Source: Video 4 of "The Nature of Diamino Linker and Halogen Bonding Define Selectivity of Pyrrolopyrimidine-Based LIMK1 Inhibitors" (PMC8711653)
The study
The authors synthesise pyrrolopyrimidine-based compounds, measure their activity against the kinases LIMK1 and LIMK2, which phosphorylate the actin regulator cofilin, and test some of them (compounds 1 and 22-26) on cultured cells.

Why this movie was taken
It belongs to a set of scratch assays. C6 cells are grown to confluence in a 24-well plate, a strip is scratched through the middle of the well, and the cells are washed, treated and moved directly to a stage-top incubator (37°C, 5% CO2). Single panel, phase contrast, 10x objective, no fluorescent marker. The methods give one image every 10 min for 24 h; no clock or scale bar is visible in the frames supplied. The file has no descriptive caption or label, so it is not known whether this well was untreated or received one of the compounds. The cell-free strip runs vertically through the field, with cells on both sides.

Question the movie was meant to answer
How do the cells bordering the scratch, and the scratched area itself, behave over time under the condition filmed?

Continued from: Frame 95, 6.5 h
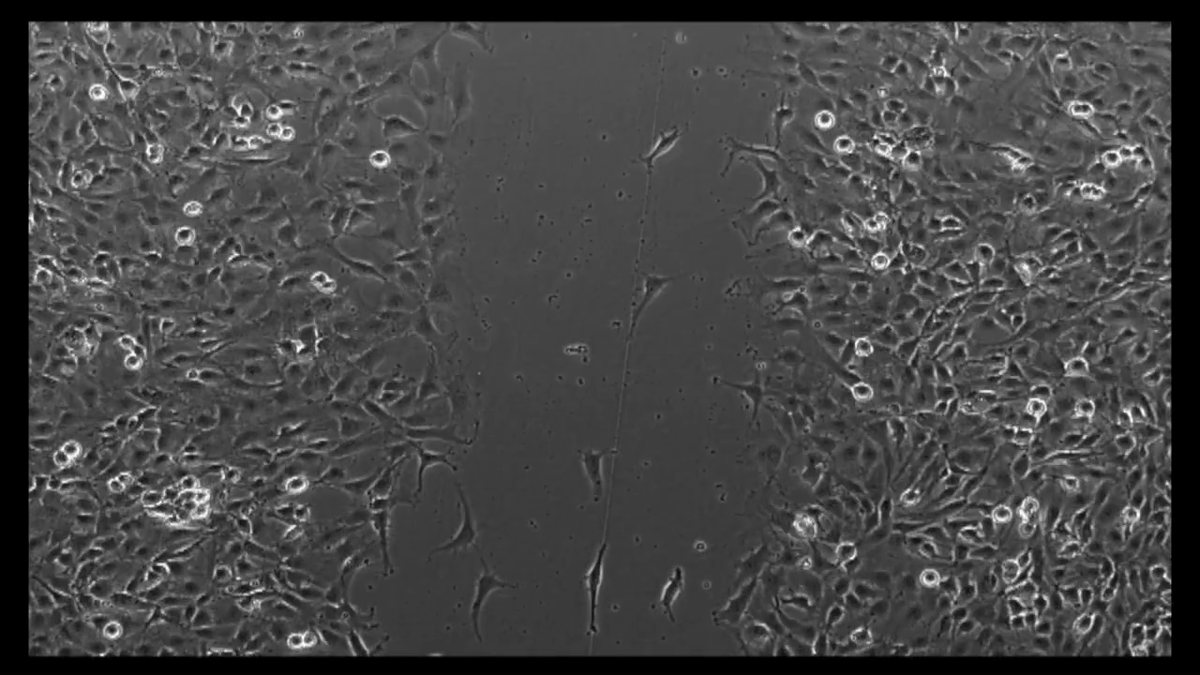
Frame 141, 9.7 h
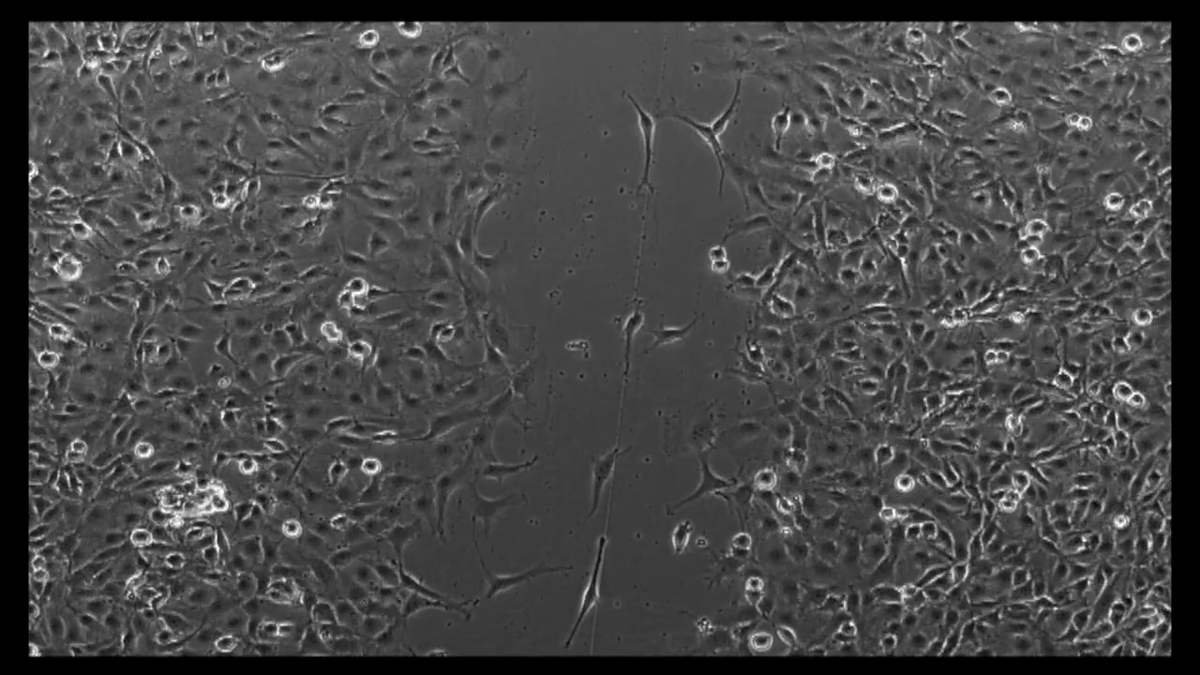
Migration continues at nearly the same steady pace, taking off roughly another fifth of the starting gap, so that only about a third of it remains. The left border gains more ground, mainly in its lower half, where the layer advances as a mostly continuous front and catches up with the formerly isolated crescent-shaped cell. The right border sheds more individuals. Near the top, two overlapping cells leave together as a multi-armed star whose tip meets an arm of the upper gap cell from about 8 h; farther down, a spindle leaves and nears the middle gap cell by 9.7 h. This probably reflects weak glioma cell-cell adhesion, and the spindle shows that sustained travel does not require lasting contact with the layer.

Division interrupts leading cells too. A spindle reaching out from the right border at 8.6 h is round by 9.1 h and a pair by 9.7 h, another case in which mitosis temporarily removes a leader.

The long-resident gap cells mostly change shape. The middle one gathers its body into a compact, bright-rimmed head with one thin, beaded process lying along the fine line, and the lower right one climbs a little and becomes compact. The bright cluster in the lower left layer persists throughout, too long for ordinary mitosis in one set of cells, so it probably includes piled-up or poorly attached cells.

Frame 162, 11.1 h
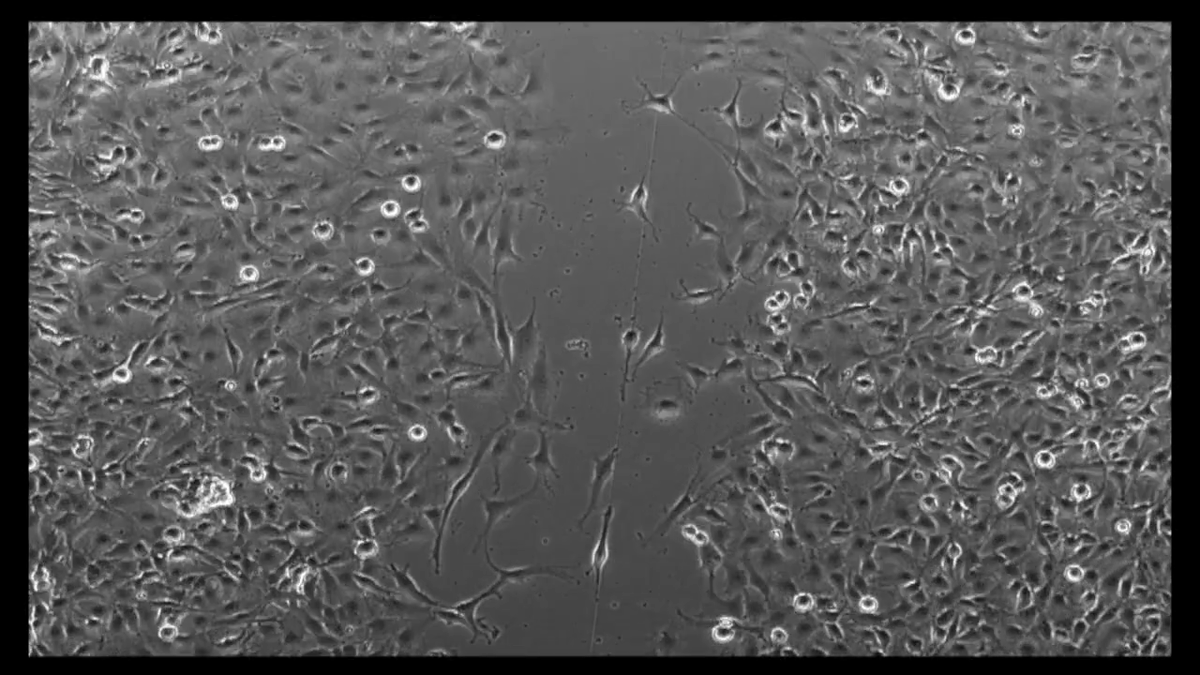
Migration slows to roughly half its earlier pace, with both borders sending out elongated cells while division runs alongside. At the lower left border, cells form a chain whose tip comes close to the lowest gap cell, so bridging may begin with individual processes before the fronts meet.

Near the top, the star resolves into two cells by about 10.2 h. The inner one travels inward, trailing a thin process back toward the layer. The upper gap spindle, whose upper end lay against the star's arm, withdraws its process on that side by 10.0 h and then moves down the gap, about an eighth of the original gap width in the next hour. Contact repulsion could explain this, although the two had been touching for some two hours. The spindle's path, and the long axes of several gap cells, follow a fine straight line, probably a groove left by scratching. Contact guidance may therefore help orient cells I described as lacking direction.

At the right border, the pair of 9.7 h opens and re-spreads by about 10.0 h, whereas a tapered edge cell lower down is round by 10.7 h and a pair by 11.1 h. In the left layer, earlier bright pairs flatten by 10.4 h, then a fresh group rounds up and some divide, replenishing cells behind the front.

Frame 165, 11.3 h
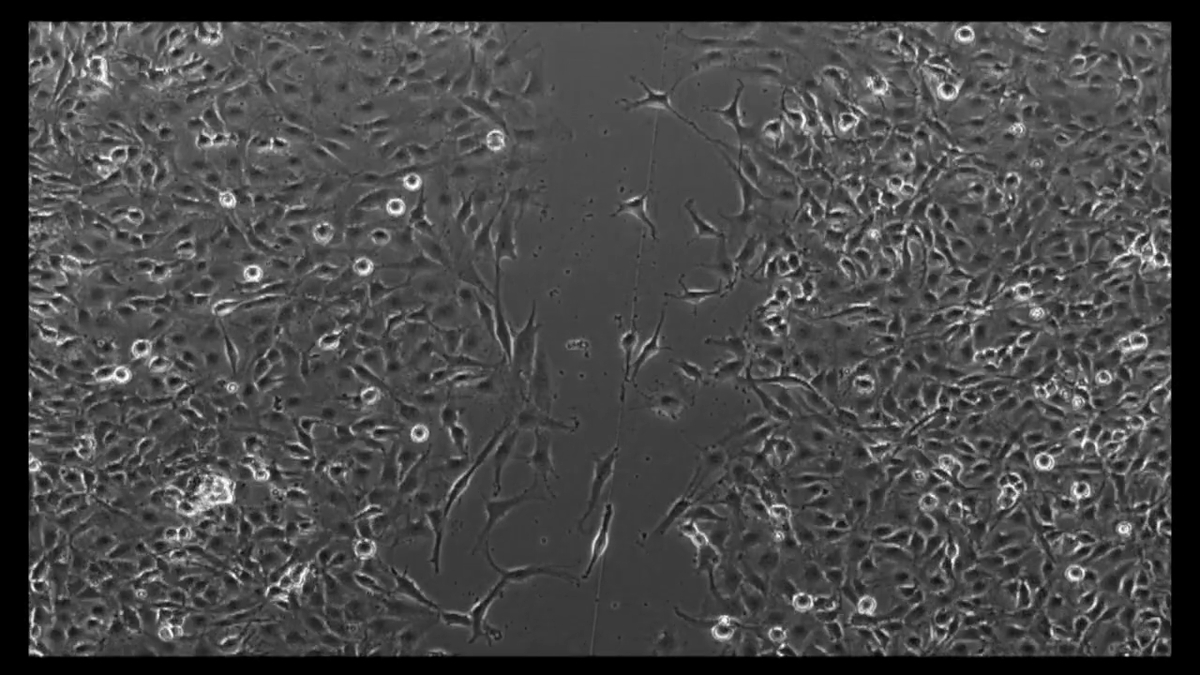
Isolated gap cells rapidly reshape while division continues behind them, and neither front gains measurable ground. The lowest gap spindle swings its rear process off the fine line to meet, or nearly meet, the tip of the left-border chain. This supports bridging by individual processes, although phase contrast cannot establish a junction. The upper gap spindle flattens into a multi-armed cell reaching sideways, so any guidance by the line is not binding. Near the middle, a broad, nearly circular spread cell draws in and becomes irregular, probably through lamellipodial collapse and actomyosin contraction.

In the left layer, two bright pairs high up dim and flatten, while a round cell below the persistent cluster becomes a pair, completing visible cleavage. A tapered cell farther up rounds, probably for mitosis. The right-border pair seen at 11.1 h also opens into irregular, re-spreading cells, returning potential migrants to the edge. Sharper outlines elsewhere probably reflect focus.

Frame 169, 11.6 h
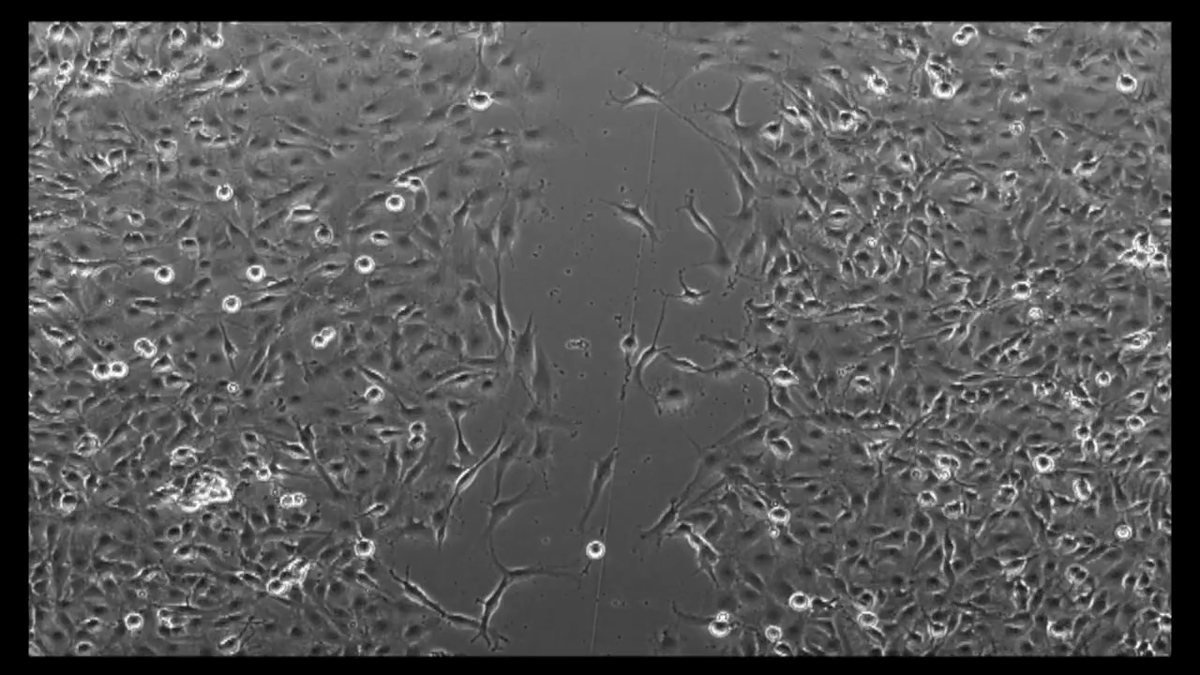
Mitotic rounding now reaches the isolated gap cells and undoes a possible bridge. The lowest spindle, still stretched toward the left-border chain at 11.5 h, is a bright sphere by 11.6 h, while the chain's arm stays extended. It has probably dismantled its adhesions and stiffened its cortex for mitosis, although detachment could look the same. The bridge I described at 11.3 h was therefore temporary at best.

In the left layer, the tapered cell that had rounded by 11.3 h is two-lobed at 11.6 h, so rounding and cleavage follow within about twenty minutes. Two round cells lying side by side near it look like a pair but are neighbours that rounded separately, each still of undivided size. A bright oval cell beside the persistent cluster also divides, while the pair below it has flattened.

Near the middle of the gap, a right-border process reaches, or nearly reaches, the middle gap cell, offering another tentative bridge. The broad cell below it spreads again after its collapse, showing that lamellipodial retraction is reversible.

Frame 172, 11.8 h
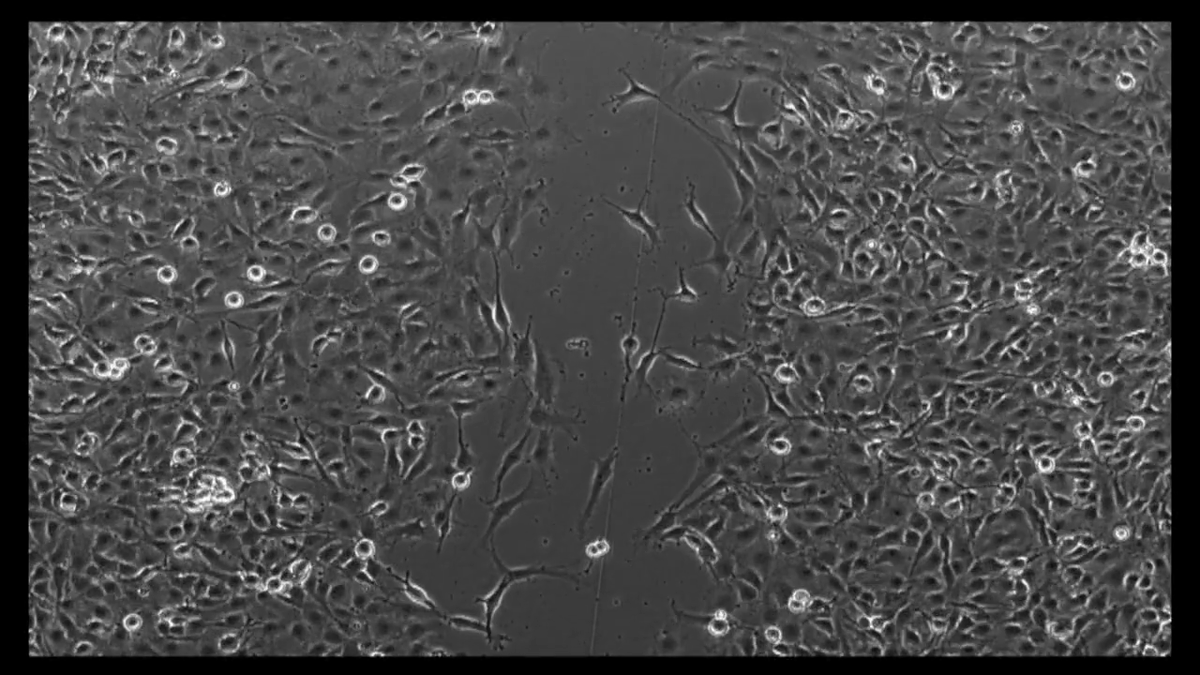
Mitosis proves to be why the lowest gap cell rounded: it is now a close pair, which rules out simple detachment and shows that an isolated cell can divide without the layer. The arm of the left-border chain still ends beside the daughters. In other cells, retraction fibres left at rounding guide the spindle and preserve a memory of the interphase shape (PMC7614879). Here the daughters lie about 50 degrees off the cell's former long axis, nearer to across the gap, so such guidance is not evident at this moment, although a pair can still turn.

At the upper left border, another round cell has become a pair, while farther down an elongated border cell has apparently rounded, temporarily giving up its reach. In the left layer, an oval cell rounds, and an earlier pair dims and flattens as its daughters re-adhere. Of the two separately rounded neighbours there, one has now cleaved, making three bodies.

Near mid-gap, a curved process retracts while a neighbouring cell grows more branched, so protrusions turn over within minutes.

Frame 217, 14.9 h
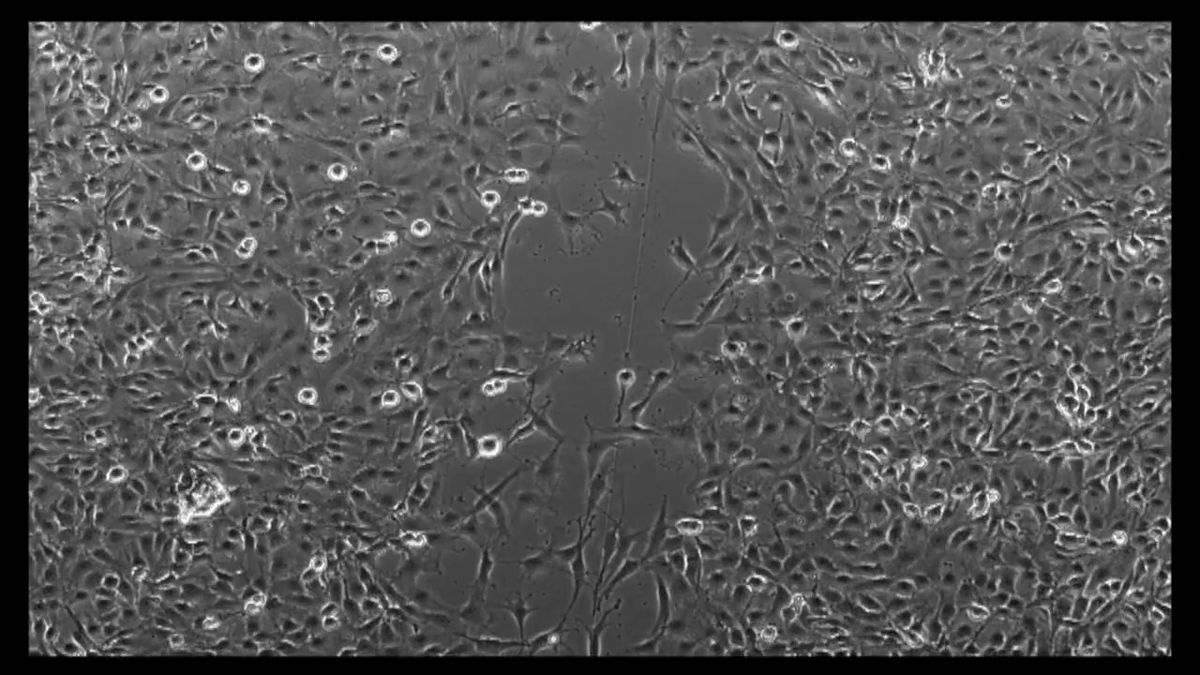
The fronts now meet by bridging rather than advancing evenly, breaking the strip into pockets. Below its middle, elongated cells from both borders and within the gap form a loose network across it; a horizontal bridge lies above, and cells nearly close the top. The upper-middle pocket stays open because both its edges hardly advance, probably for want of leader cells there.

Division supplies the bridges. The chain-tip cell beside the dividing lowest gap cell is round by 12.2 h, a pair by 12.5 h, and replaced by elongated cells by 13.0 h, so the bridge that I called temporary is rebuilt. The multi-armed upper gap cell withdraws all its arms between 13.5 and 13.6 h, is a pair by 14.0 h and two star-shaped cells by 14.7 h. Near the top, a long spindle rounds by 14.0 h, divides soon after, and its daughters are elongating by 14.7 h. Mitosis thus pauses movement but can double the local colonisers. The middle gap cell does not take part: it keeps its compact, rounded head and a single thin process along the fine line.

The refractile left-layer cluster becomes more compact, which still favours piled-up cells.

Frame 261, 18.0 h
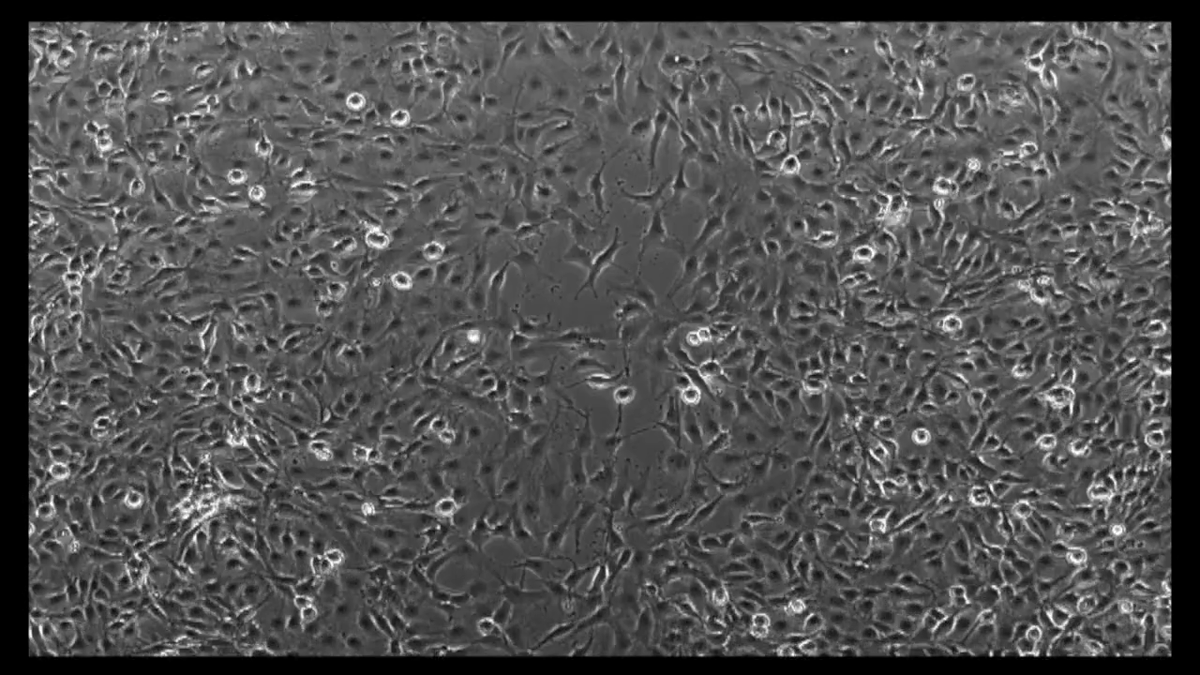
The scratch is now nearly closed, because cells flatten and lengthen across the bridges and fill the spaces between them. The lower network becomes an almost continuous, looser layer by about 17.5 h, leaving small holes. The upper-middle pocket shrinks mainly from its top and right side, where cells enter as spindles and stars. Cells along its left edge lie parallel to the border, so misdirected polarity may explain that edge's slow advance better than the lack of leaders I suggested.

Division continues as space runs out: near that edge, a cell is round by 16.0 h, a pair by 16.5 h and flattened by 16.9 h. By contrast, the middle gap cell keeps a round, bright body but still holds its thin process along the fine line throughout. It is therefore not rounded for mitosis; its body probably adheres poorly while the process keeps its grip. Beside the pocket's left edge, a granular two-lobed cell condenses by about 17.2 h into a small, very bright body, probably dying. The refractile left-layer cluster loosens, consistent with re-spreading. LIMK status remains unknown.

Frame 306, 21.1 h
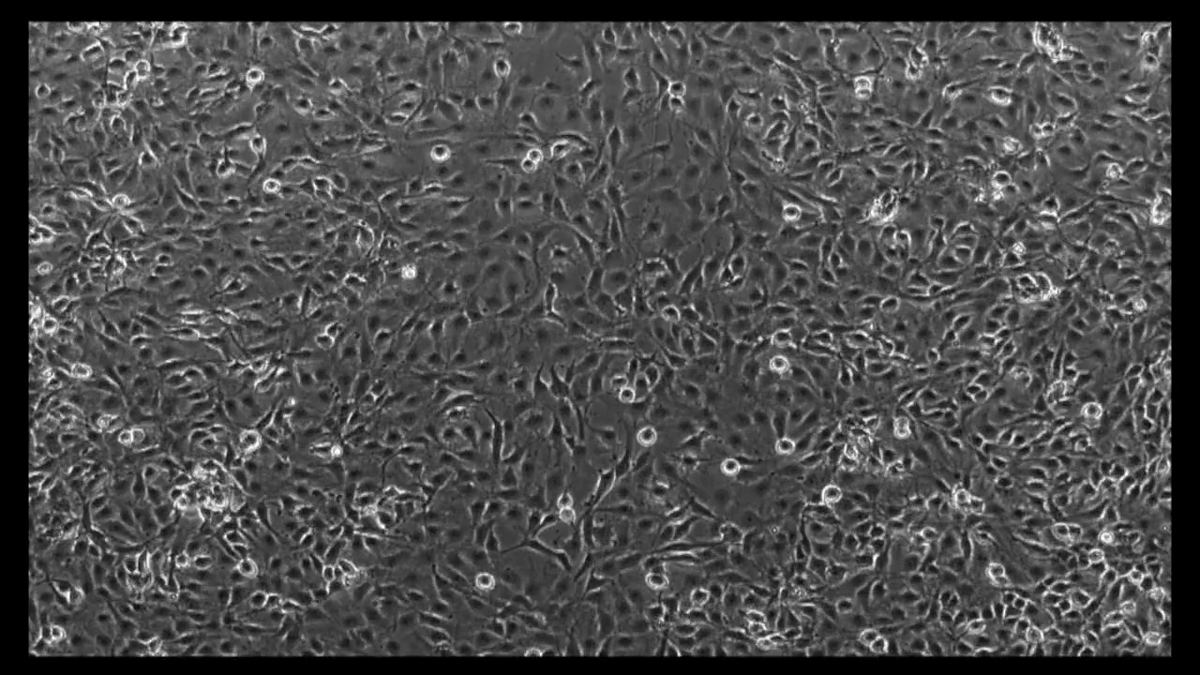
The layer becomes effectively continuous: the upper-middle pocket fills by about 19.5 to 20 h, leaving only small spaces between cells. Migration and division close it together. Cells spread inward from its margins, while a bright, paired cell appears inside it at 19.0 h and has flattened by 19.5 h. With no free edge left, migration has little net outcome, and the former strip remains as looser, flatter, more elongated cells, probably because density equalises more slowly than coverage.

The middle gap cell with the rounded body now truly enters mitosis: it loses its process by 18.5 h, becomes a full sphere and is a pair by 19.4 h, beside another cell that has just divided. Its mitosis takes about an hour, as in most cells here, but the daughters are still compact and unspread at 21.1 h.

Division continues after contact, so closure has not visibly stopped the cell cycle. In the right layer, one pair formed by 18.5 h flattens within about an hour, while another, cleaved by 18.8 h, stays bright for two, perhaps delayed by crowding. Closure shows that migration and cytokinesis suffice here, but without a control LIMK status remains unresolved.

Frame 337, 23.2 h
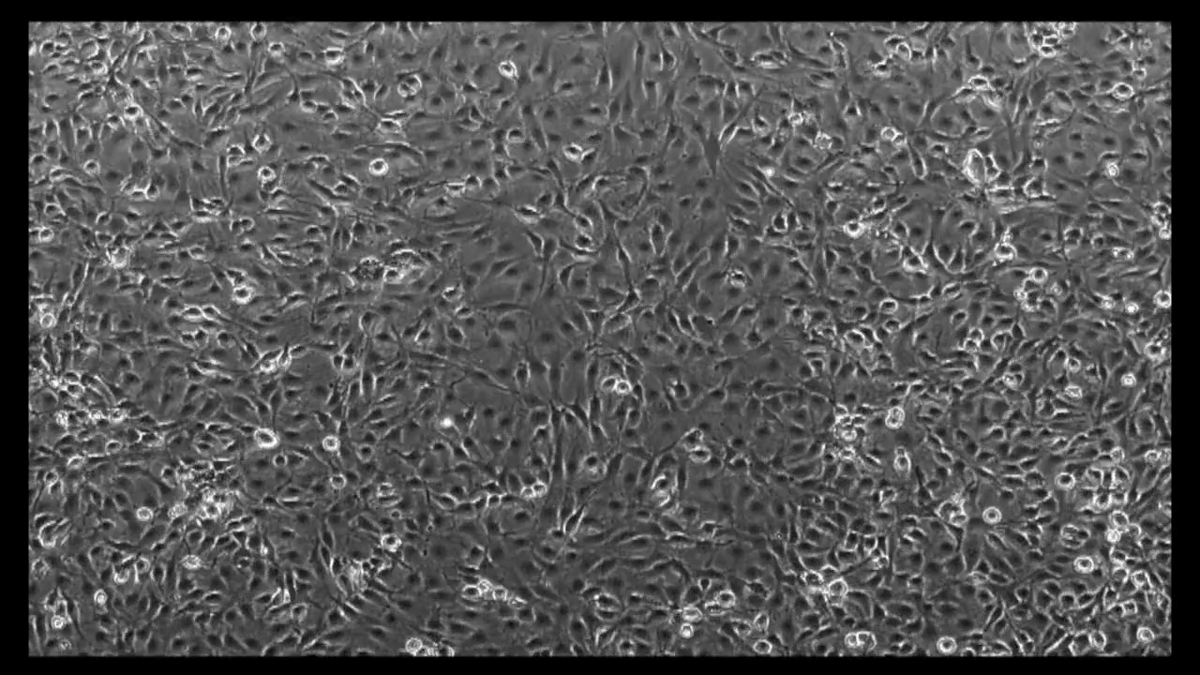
The closed layer is now filling in rather than migrating, with mitosis continuing in both the former strip and the older layers. On the right side of the strip, one round cell forms a close pair by 21.5 h and flattens by 21.7 h, so some daughters still re-adhere quickly in a continuous layer. At mid-strip, the pair that divided at 19.4 h is still compact and bright-rimmed at 23.2 h, nearly four hours later. A cell rounding right beside it divides by 22.0 h and flattens soon after, so crowding at that spot does not prevent re-spreading. The right-layer pair that cleaved by 18.8 h likewise stays bright throughout. Both pairs probably re-attach poorly or have separated incompletely.

One round cell left of mid-strip condenses by 22.5 h into a small, very bright body that does not re-spread, probably a dying cell. Meanwhile the refractile clumps in both layers loosen, as their cells re-attach or fragment.

More cells round up in the right layer by 23.2 h, from division or crowding. The strip stays flatter and less dense, with many cells elongated along it, so density still lags coverage. LIMK status remains unresolved.

